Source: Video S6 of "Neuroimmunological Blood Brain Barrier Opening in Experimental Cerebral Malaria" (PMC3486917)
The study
The authors infect mice with different rodent malaria parasites and compare disease, brain tissue and the blood-brain barrier, partly by confocal imaging of live, anaesthetised mice through a cover-slipped window in the skull.

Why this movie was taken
It is part of the description of how infected red blood cells behave in small vessels of the outer cortex. The mouse is a Swiss Webster infected with Plasmodium yoelii 17XL expressing a red fluorescent protein (PyXL-RFP); such mice were imaged at over 50% parasitemia, typically day 5 or 6. Red: parasites inside red blood cells. Green: BSA-FITC, a plasma marker filling the vessel lumen. Other blood cells exclude the marker and look dark; because the laser scans slowly, moving cells are distorted, from ovals to narrow streaks as speed rises. The yellow objects are not identified in the paper. Single panel, about 1.6 s per frame, printed clock 0 to 63.57 s (the paper calls the recording two minutes). No scale bar in the frames.

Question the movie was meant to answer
How do infected and other blood cells move through a brain capillary over time?

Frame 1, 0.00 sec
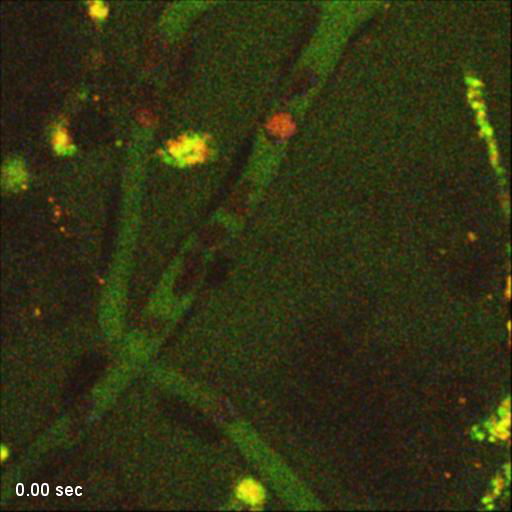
These are capillaries of the outer cortex, tubes of thin endothelium joined by tight junctions that hold plasma and albumin in the blood while red cells squeeze through, often in single file, to deliver oxygen. Where branches join, cells and plasma can divide unevenly, so one limb may carry more cells than its neighbour. In this mouse, *P. yoelii* 17XL has probably occupied more than half the red cells. The experiment asks whether infected cells still travel like the others or slow, stick and obstruct the vessel.

BSA-FITC fills two limbs that converge on a junction with two further branches, so these lumens contain plasma. One RFP-labelled infected cell spans much of the wider limb; its round outline suggests it is slow or still during this scan. A fainter one sits at the end of the neighbouring limb, perhaps partly out of focus. Several marker-excluding cells crowd the wider limb between the infected cell and the junction, with plasma squeezed around them; they could be uninfected red cells or leukocytes. The narrower limb looks mostly cell-free. The granular bodies outside these lumens, bright in both channels, may be autofluorescent perivascular macrophages, but that is a guess. One frame cannot show flow direction or adhesion.

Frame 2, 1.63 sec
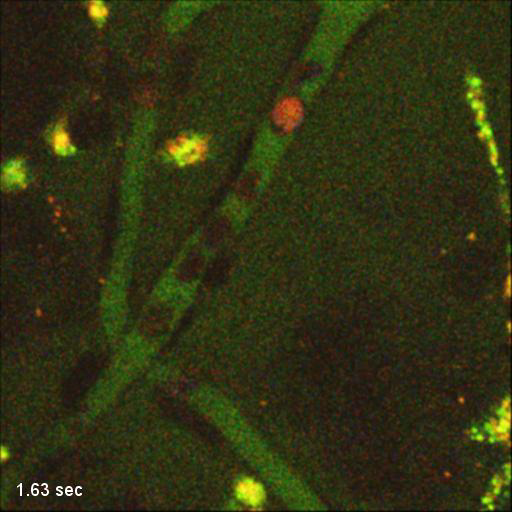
Blood is creeping through this junction, and the infected cell is moving with it, so it is slow but not arrested. It has advanced about half its own diameter away from the junction in 1.6 s, and the marker-excluding cells behind it have shifted the same way by unequal, similarly small steps, keeping their order. Another cell now sits at the base of this limb. The faint infected cell in the neighbouring limb has also moved away from the junction, while a plasma gap in the lower branch, probably a cell, has moved toward it. That branch therefore seems to feed both limbs.

Healthy cortical capillaries usually carry red cells hundreds of micrometres per second, so this is probably sluggish flow through the whole segment, rather than one cell gripping endothelium; the cause is unclear. The dark body beside the crowded lumen stays put, so it is probably an endothelial or pericyte nucleus, not a travelling blood cell.

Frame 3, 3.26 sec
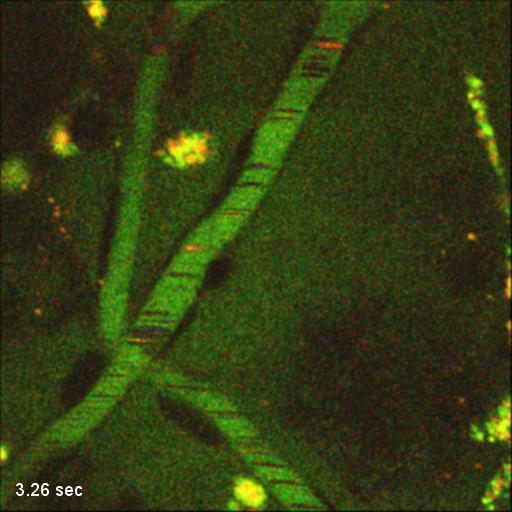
Flow has abruptly restarted in the wide limb. The infected cell and its dark neighbours, round a frame ago, have been swept on, and the cells now passing are cut into thin streaks because each crosses the scan in a small fraction of a frame. RFP streaks are about as thin as dark ones, so infected cells travel about as fast as the others and none visibly holds the wall. My sluggish-flow reading therefore describes a brief slowdown, not a lasting state.

Both lower branches also carry streaks, so the change spans the connected network. The narrow limb shares it only weakly: its lumen is still streak-free plasma, and the faint infected cell, if the same one, has moved nearly two diameters farther from the junction, about twice its previous step, without being swept out of view. Resistance there is probably higher. BSA-FITC has brightened in every lumen, perhaps because incoming plasma replaces plasma dimmed by repeated scanning.

Perhaps a leukocyte plug cleared or arteriolar pressure rose, both out of view; brief capillary stalls also occur in healthy cortex, most lasting under 8 s (PMC10495839). The streaks of a single scan do not settle direction.

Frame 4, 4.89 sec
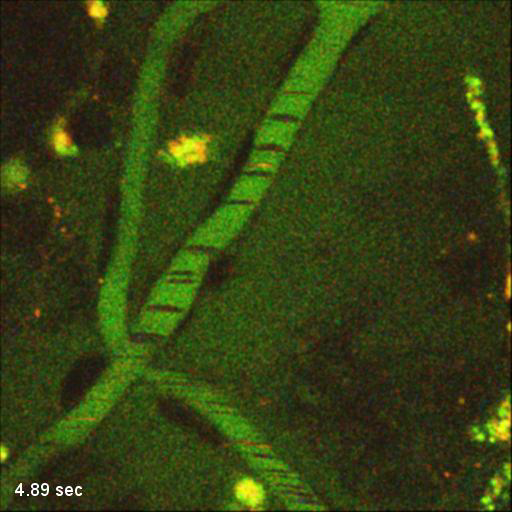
The infected cell lodged in the narrow limb has gone, and plasma now fills that limb continuously through its bend, where BSA-FITC had stopped short at the cell. That corrects my idea that this end was merely out of focus: the infected cell, perhaps with others beyond it, was probably filling the lumen and excluding plasma. A cell creeping through a tight capillary raises resistance, so its passage was probably a transient plug rather than firm adhesion. Its exit falls between frames. The limb still shows no cell streaks, so nearly all cells reaching the junction probably take other branches, as plasma skimming would produce.

Flow elsewhere stays fast. Streaks in the wide limb are somewhat thicker, perhaps a slight slowing, while the lower branches carry finer ones. RFP streaks travel among dark ones in all three. Dark streaks predominate despite the high parasitemia, but young parasites may be too dim to register at this speed.

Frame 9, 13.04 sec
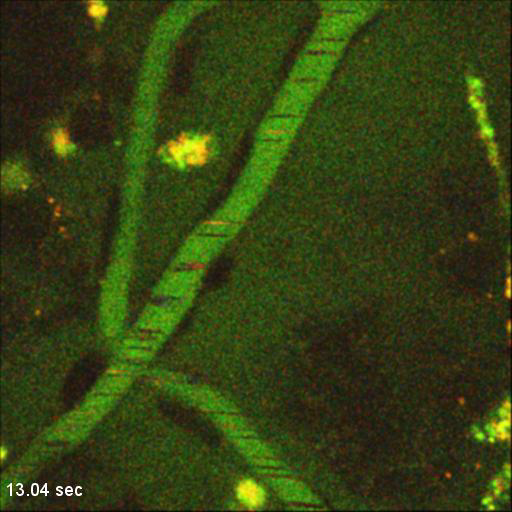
Flow stays brisk through the connected network: for about 10 s since the restart, every scan catches cells in the wide limb and both lower branches as streaks. RFP-labelled and dark cells travel intermingled, sometimes in clusters separated by clear plasma, and no infected cell persists at one wall position from scan to scan, as firm adhesion would require.

The slow scan tilts each streak according to its cell's direction. Taken together, the tilts indicate that cells arrive along the broader lower branch and leave through both the wide limb and the slimmer lower branch. The slimmer branch has therefore probably reversed, because the gap in it crept toward the junction before the restart. Streak thickness and tilt suggest roughly 0.3–0.5 mm/s, if cells are about 6 µm wide.

Speed is not uniform. Cells often appear thicker at the base of the wide limb, infected or not, than midway along it. The lumen is about a third broader there, so cells should slow as the same flow spreads over a larger cross-section; parasite adhesion is not needed.

The narrow limb shows no cells. Plasma skimming remains possible, but evenly labelled plasma does not reveal its own movement, so this limb could equally be nearly stagnant.

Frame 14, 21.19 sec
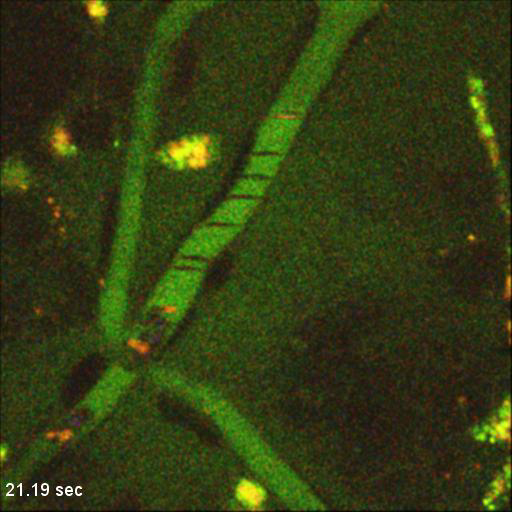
Flow near the junction has collapsed again, after staying fast through about 19.6 s. RFP-labelled and dark cells now keep compact outlines at the base of the wide limb, and plasma is squeezed out of the junction where they crowd together. Another such pair sits in the broader lower branch, which had been supplying the junction. The slimmer branch has lost its streaks and holds only plasma, as expected if flow there has nearly stopped and the stretch in view happens to contain no cell.

Cells higher in the wide limb are still streaks. One unbranched tube of similar width must carry nearly the same flow along its length, so flow probably fell while this scan was progressing toward the junction. Brief flow dips can therefore thicken streaks at the limb's base too, in addition to the broader lumen there.

Infected and dark cells slow together, which favours a network-wide pressure drop or a transient jam over selective adhesion. The crowded junction could be the jam's cause or its result, and one scan cannot show whether these cells are fully stopped.

Before the stall, at 17.9 s, a long marker-excluding body appeared well along the narrow limb and was gone by the next scan. Cells therefore do enter that limb occasionally during fast flow.

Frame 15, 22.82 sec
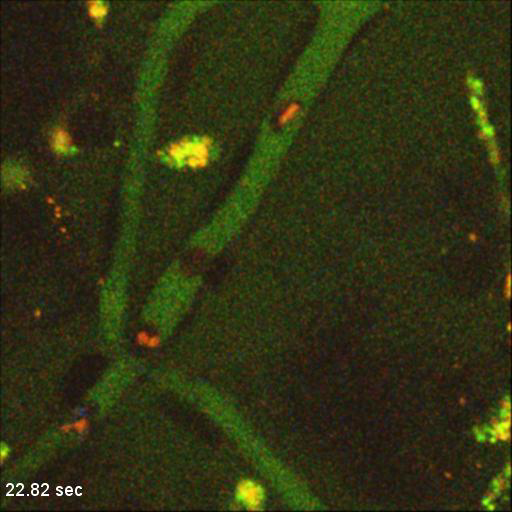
Slow flow now extends along the whole wide limb, confirming that the slowdown arrived during the previous scan. Cells there have compact outlines instead of streaks: an RFP-labelled cell well along the limb, a marker-excluding cell midway with perhaps a trace of RFP, and an RFP cell at the base. Nothing is firmly stuck. The pair in the lower branch has crept up to about one cell diameter toward the junction, and the basal RFP cell, if the same one, has edged into the limb. Infected and dark cells again slow together.

Plasma has reopened the junction without flow recovering, so a cell jam there is a less likely cause than reduced driving pressure or resistance elsewhere. Long plasma gaps show that few cells occupy this limb; the slow scan multiplied streaks when flow was fast.

BSA-FITC dims in all lumens, including the narrow limb, while the perivascular bodies stay bright. Slowed plasma may be photobleaching, which would suggest the narrow limb was perfused earlier, but a focus shift could also contribute.

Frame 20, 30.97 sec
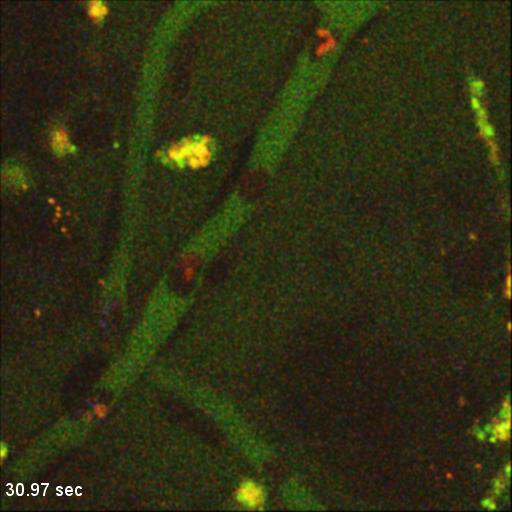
Flow persists at a crawl, and infected cells move with it. After almost pausing at first, both RFP-labelled cells and the marker-excluding cell between them advance together along the wide limb, away from the junction, about three cell diameters in 8 s. The middle cell, faintly RFP-positive at best, travels only slightly farther. The parasites change shape and orientation within their host cells, as tumbling or deforming red cells would show; rolling along endothelium is possible, but nothing is held in place.

The infected cell in the broader lower branch advances only about one diameter. Meanwhile a plasma gap, probably a cell, has entered the far end of the slimmer lower branch and begun moving toward the junction. That branch carried cells away from the junction during fast flow, so it has probably reversed and now supplies much of the wide limb's flow. Pressures around the junction have therefore changed relative to one another, rather than falling equally everywhere.

In the narrow limb, the plasma column's end recedes from the junction and a marker-excluding body follows it. A cell has probably entered, so my earlier suggestion of near-complete cell exclusion there does not hold at slow flow, though focus drift could blur its mouth.

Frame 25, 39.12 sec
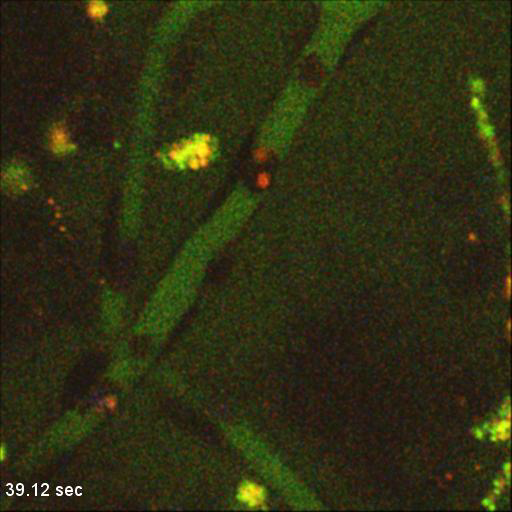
Flow stays at a crawl but differs between branches, and infection does not decide which cells advance. In the wide limb, the leading RFP-labelled cell passes out through the far fork, while the marker-excluding cell and the infected cell behind it each travel about four diameters away from the junction, keeping a similar plasma gap. The trailing infected cell now shows two RFP bodies: probably a doubly infected red cell tumbling into view, or two cells pressed together.

Plasma gaps, probably cells, pass along one lower branch toward the junction, and a marker-excluding cell now sits at the wide limb's base, supporting this branch as the main feeder.

In the other lower branch, the infected cell advances less than half a diameter. Adhesion is possible, but a weak pressure difference or tight mouth could also hold it. In the narrow limb, the marker-excluding body moves up early, followed by fresh plasma, then nearly stops without visible RFP. Its entry is thus confirmed, and slowing there evidently needs no strongly labelled parasite.

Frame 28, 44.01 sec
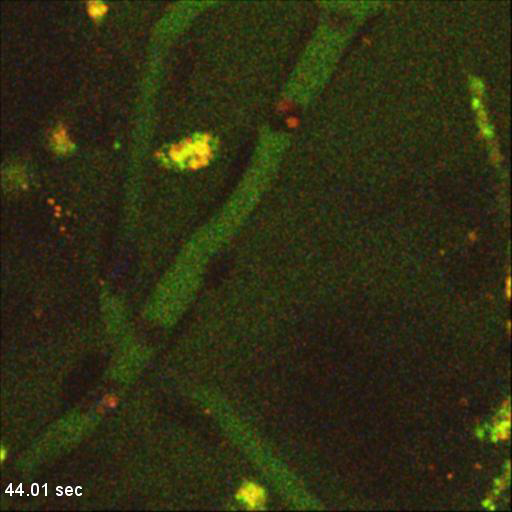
Perfusion is now limited mainly to one path: the feeder branch into the wide limb. There, the infected cell with two RFP bodies and the marker-excluding cell ahead of it advance in near lockstep, about two diameters in 4.9 s, and the latter reaches the far fork. If these are red cells about 6 µm wide, that is only 2–3 µm/s. Carrying parasites does not slow the trailing cell. Its two RFP bodies move as a unit, which fits a doubly infected cell, though a clinging pair remains possible.

Plasma in the feeder advances toward the junction by a similar distance, filling a gap where cells probably were. The marker-excluding cell at the wide limb's base moves less than one diameter, so the plasma column ahead of it lengthens; plasma probably slips around it where the lumen is broader.

The infected cell in the other lower branch and the marker-excluding body in the narrow limb make no net progress. Adhesion remains possible for the former, but stalling in both branches also fits weak driving pressure.

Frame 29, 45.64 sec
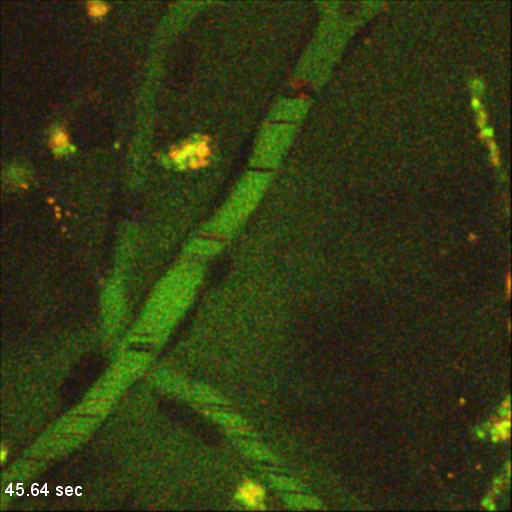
Fast flow has resumed, and the restart was probably caught mid-scan. Near the far fork, the infected cell with two RFP bodies is only about one diameter farther on, still recognisable but flattened. Cells behind it are thin streaks, packed closest in the lower branches, as expected if blood accelerated while the scan progressed toward them.

The slimmer lower branch has reversed again. During the crawl it delivered cells to the junction, but the tilt of its streaks now shows cells leaving, as in the earlier fast phase. The broader lower branch is therefore the probable supply.

The infected cell that barely advanced for about 20 s in that broader branch is gone and its site is streaming, so firm, lasting adhesion is unlikely; weak driving pressure probably held it. Both lower branches restart together, favouring pressure recovery upstream of the broader branch or a released obstruction out of view.

The narrow limb shares the push weakly: its marker-excluding cell moves about two diameters away from the junction but stays compact, consistent with higher resistance. BSA-FITC is brighter behind this cell and the doubly labelled one, yet dim ahead of them. Fresh plasma is probably replacing photobleached plasma, making a focus shift a less likely cause of the earlier dimming.

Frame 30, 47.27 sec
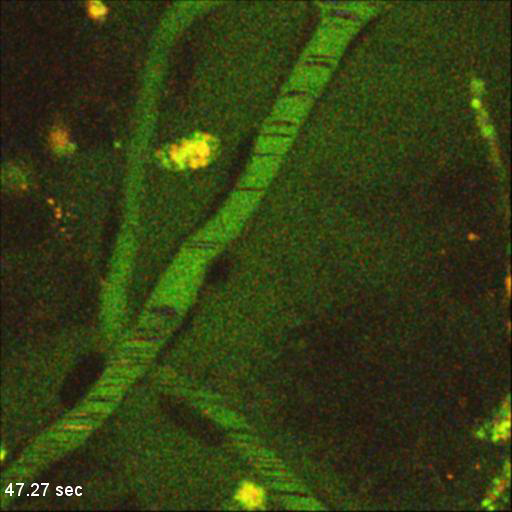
Fast perfusion is now established along the whole wide limb. The infected cell with two RFP bodies has been cleared, and cells cross as thin streaks from the far fork to the junction. RFP-labelled and dark streaks mingle in the broader lower branch, including where an infected cell had sat through the crawl, so again no infected cell is visibly retained. One thicker dark streak at the wide limb's base marks a cell that is probably slower, where the lumen is broadest.

The narrow limb has also been flushed: its marker-excluding cell has gone and BSA-FITC fills it continuously, brighter than a scan ago in its distal part. Plasma beyond the former position of the doubly infected cell has brightened too, supporting replacement of photobleached plasma.

Streaks again pack more densely in the lower branches than in most of the wide limb. Because this recurs under fast flow, packing alone was weak evidence for my mid-scan restart. It fits a dividing junction: if both lower branches fed the wide limb, that limb should carry their combined cell flux. Cells probably arrive through the broader branch and split between the wide limb and the slimmer one.

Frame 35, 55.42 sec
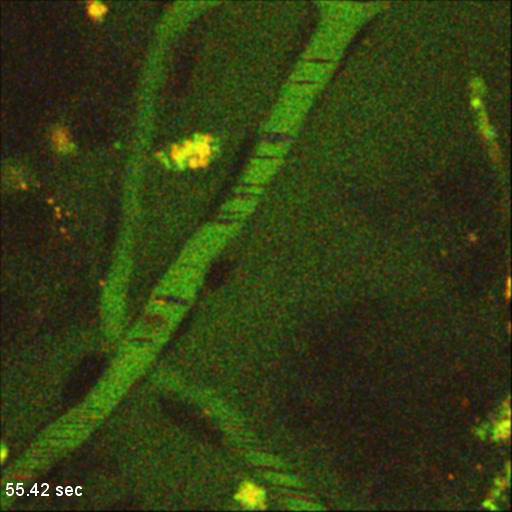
Fast flow is sustained for these 8 s, with no new stall. Cells cross most of the wide limb and both lower branches as thin streaks, and RFP-labelled cells appear at different sites in successive scans, so none is visibly retained.

The exception is the base of the wide limb, where nearly every scan catches thicker dark cells, some with RFP; now an RFP cell sits beside a dark streak, with a rounder, partly RFP-positive body just below. Streaks on either side stay thin. A flow dip recurring at exactly that stage of so many scans is unlikely, so local slowing is the better reading. The lumen is broadest there, about a third wider than midway along the limb, so cells should slow by nearly half as the same flow spreads across it; a few very thick ones may also travel in slower plasma near the wall. Infected and dark cells are both affected, so parasite-specific adhesion is not needed.

Plasma still fills the narrow limb, with one brief interruption midway at 52 s that is probably a passing cell.

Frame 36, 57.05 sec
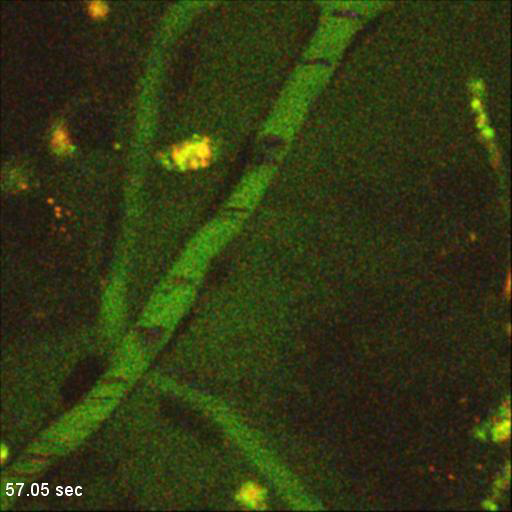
Blood flow through this network is weakening after about 10 s of fast perfusion. Fewer cells now cross the wide limb during the scan, and several leave thicker marks, including a compact marker-excluding body (one cell or two close together) midway along and a faintly RFP-positive cell at the base. Thin streaks still lie between them, so flow has probably become unsteady within this scan rather than stopped.

The lower branches now differ. The slimmer one, which had been draining the junction, has lost all its streaks and holds only plasma: its flow has probably dropped sharply, though a scan moving the same way as its cells also catches fewer of them as they slow. The broader supply branch still carries dark and RFP-labelled streaks, but more widely spaced, which suggests lower cell flux. A similar loss of streaks from the slimmer branch accompanied the stall at 21 s, so this may be the start of another.

Slowing midway along the limb shows that it is not confined to the junction. Cells with and without visible RFP slow together, again favouring weaker driving pressure or obstruction out of view over parasite adhesion. The narrow limb remains plasma-filled.

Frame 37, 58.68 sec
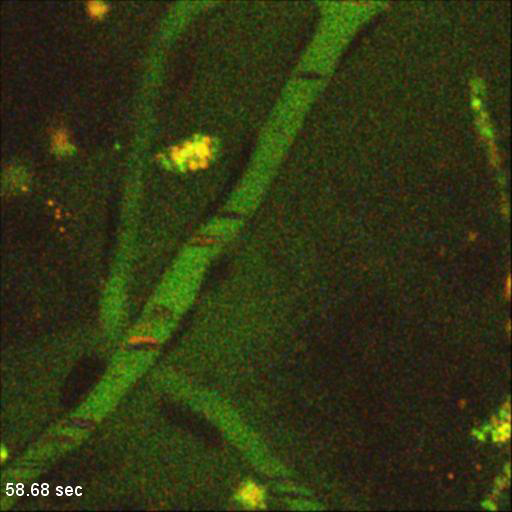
Blood is still moving, so the weakening has not become the stall I suspected at 57 s. The compact marker-excluding body midway along the wide limb has been carried away, and the cells replacing it are flattened streaks rather than rounded outlines. Few cross during the scan, with long plasma gaps between them, so cell flux remains low and speed is probably intermediate.

Cells with and without visible RFP again travel in small groups: dark and faintly RFP-positive streaks lie close together midway, and a strongly RFP-labelled cell with a dark edge sits at the limb's base. That edge could be host-cell cytoplasm or a neighbouring cell; the strong RFP may mark a more mature parasite. Its flattened shape argues against arrest.

The slimmer lower branch carries dark streaks again in its distal part, so it was not lastingly blocked. Its plasma-only phase probably reflected brief, uneven cell supply. The narrow limb remains plasma-filled, with no clear cell passage.

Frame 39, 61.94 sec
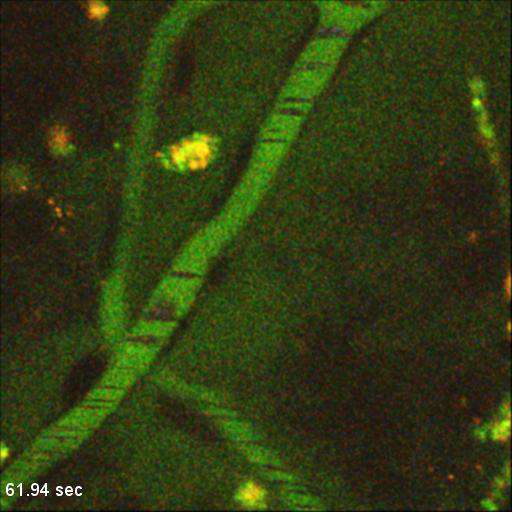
Cell supply to this junction has recovered, so the weakening near 57 s was a transient dip and no second stall followed. By 60 s the broader lower branch again carries closely packed thin streaks, and the slimmer one goes from streaks only in its distal part to streaks along most of its length.

Infected cells are carried through with this flow. At 60 s several strongly RFP-labelled streaks crossed the wide limb beside dark ones; by 62 s they are gone and nearly all its cells look dark, so none was visibly retained. With parasitemia this high, some dark cells probably carry dim parasites.

Cells at the wide limb's base were thin at 60 s but are thicker again now, including a diffuse marker-excluding body. The broad lumen there is constant, so the strongest slowing must be intermittent, perhaps when a cell strays near the wall. The narrow limb remains plasma-filled, without a clear cell passage, consistent with plasma skimming though not proof of plasma flow.

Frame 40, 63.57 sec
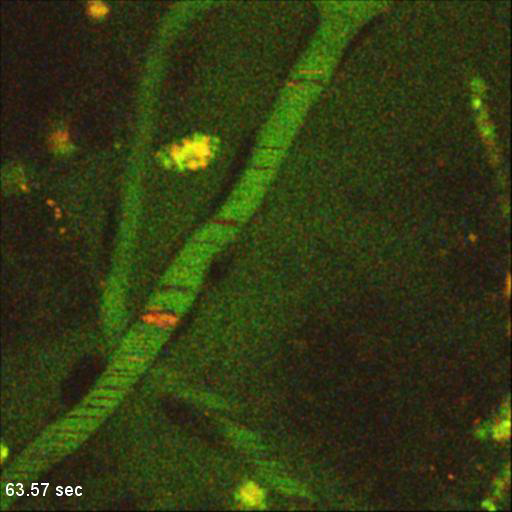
Blood is still flowing fast as the recording ends, and infected cells travel in it with the rest. Thin RFP streaks lie near the far fork and just below the wide limb's base, among dark streaks of similar thickness, and the broader lower branch is densely packed with cells.

A strongly RFP-labelled cell now occupies the limb's base, where the previous scan showed dark cells, so it is a new arrival. It is flattened but much thicker than the streaks on either side, which fits local slowing there. Dark cells have slowed at the same place, so this need not be adhesion, although with no later frame its departure cannot be checked.

The slimmer lower branch looks dimmer and its streaks less distinct, perhaps from slight focus drift. The narrow limb remains plasma-filled.

Over 64 s, flow alternated between crawling and streaming, and every infected cell that paused earlier later moved on. The cause of the stalls lies out of view, and one vessel cannot exclude adhesion elsewhere.

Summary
Cortical capillaries deliver oxygen by passing red cells and plasma through tight endothelial tubes, and flow at a junction divides unevenly among its branches. Here BSA-FITC outlined four branches carrying RFP-labelled infected cells among marker-excluding cells. Flow crawled at 0–1.6 s, streamed from 3.3 to 19.6 s, and dropped during the 21.2 s scan. Through 44 s it crawled, latterly at perhaps 2–3 µm/s if the cells are about 6 µm wide. Infected and dark cells then moved away from the junction along the wide limb, while an infected cell in the broader lower branch barely advanced. Flow restarted at 45.6 s and swept that cell away. Fast flow, roughly 0.3–0.5 mm/s on the same assumption, continued to the end apart from a dip near 57–58.7 s. Streak tilt indicates that the broader lower branch supplied the junction during fast flow while the slimmer one drained it; during the crawls cells in the slimmer branch moved toward the junction instead. The narrow limb carried plasma but few visible cells. The shared slowing and recovery favour fluctuating driving pressure or an obstruction out of view over parasite-specific adhesion.

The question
Infected cells moved with the other cells: as thin streaks among dark streaks when flow was fast (13.04, 55.42 s), and in slow file with them when flow fell (22.82–44.01 s). The doubly labelled cell kept pace with the dark cell ahead. The infected cell held in a lower branch was gone after the restart (45.64 s), so no lasting adhesion was seen; the thick RFP cell at 63.57 s has no later frame. In the same study's movie of blocked capillaries, by contrast, infected cells stay fixed for 39 s in lumens without BSA-FITC.

The movie answers this partly. It shows mobility during the crawl clearly, but fast cells cannot be tracked between scans. Dark cells may carry dim parasites or be leukocytes, and this is one network without an uninfected control.

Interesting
1. Flow stalled for over 20 s, and the slimmer lower branch reversed with the stall and again with recovery. In healthy cortex most individual stalls last under 8 s (PMC10495839). The stall is certain and the reversal well supported, but their cause is not seen: a plug or pressure drop upstream of the broader branch would fit both, and arteriolar tone or anaesthesia could contribute. Wider imaging with labelled leukocytes, blood-pressure recording and uninfected controls would help.

2. The narrow limb showed only two brief probable cell passages during sustained fast flow (17.9 and 52.2 s), yet a marker-excluding cell entered during the crawl. This could be flow-dependent plasma skimming, with moderate confidence. Its plasma dimmed in the stall and brightened after the restart, probably as fresh plasma replaced bleached plasma, so it was perfused to some extent. Rapid line scans of labelled red cells and a photobleached plasma spot would measure cell and plasma flux.

3. Cells with and without visible RFP often looked thicker at the wide limb's base, where the lumen is about a third broader than midway along it. Cells should slow there because the same flow fills a larger cross-section. Confidence is moderate, since flow may change within a scan and rolling leukocytes or near-wall travel could account for the thickest marks. High-speed imaging with parasite-DNA and leukocyte labels would separate these.

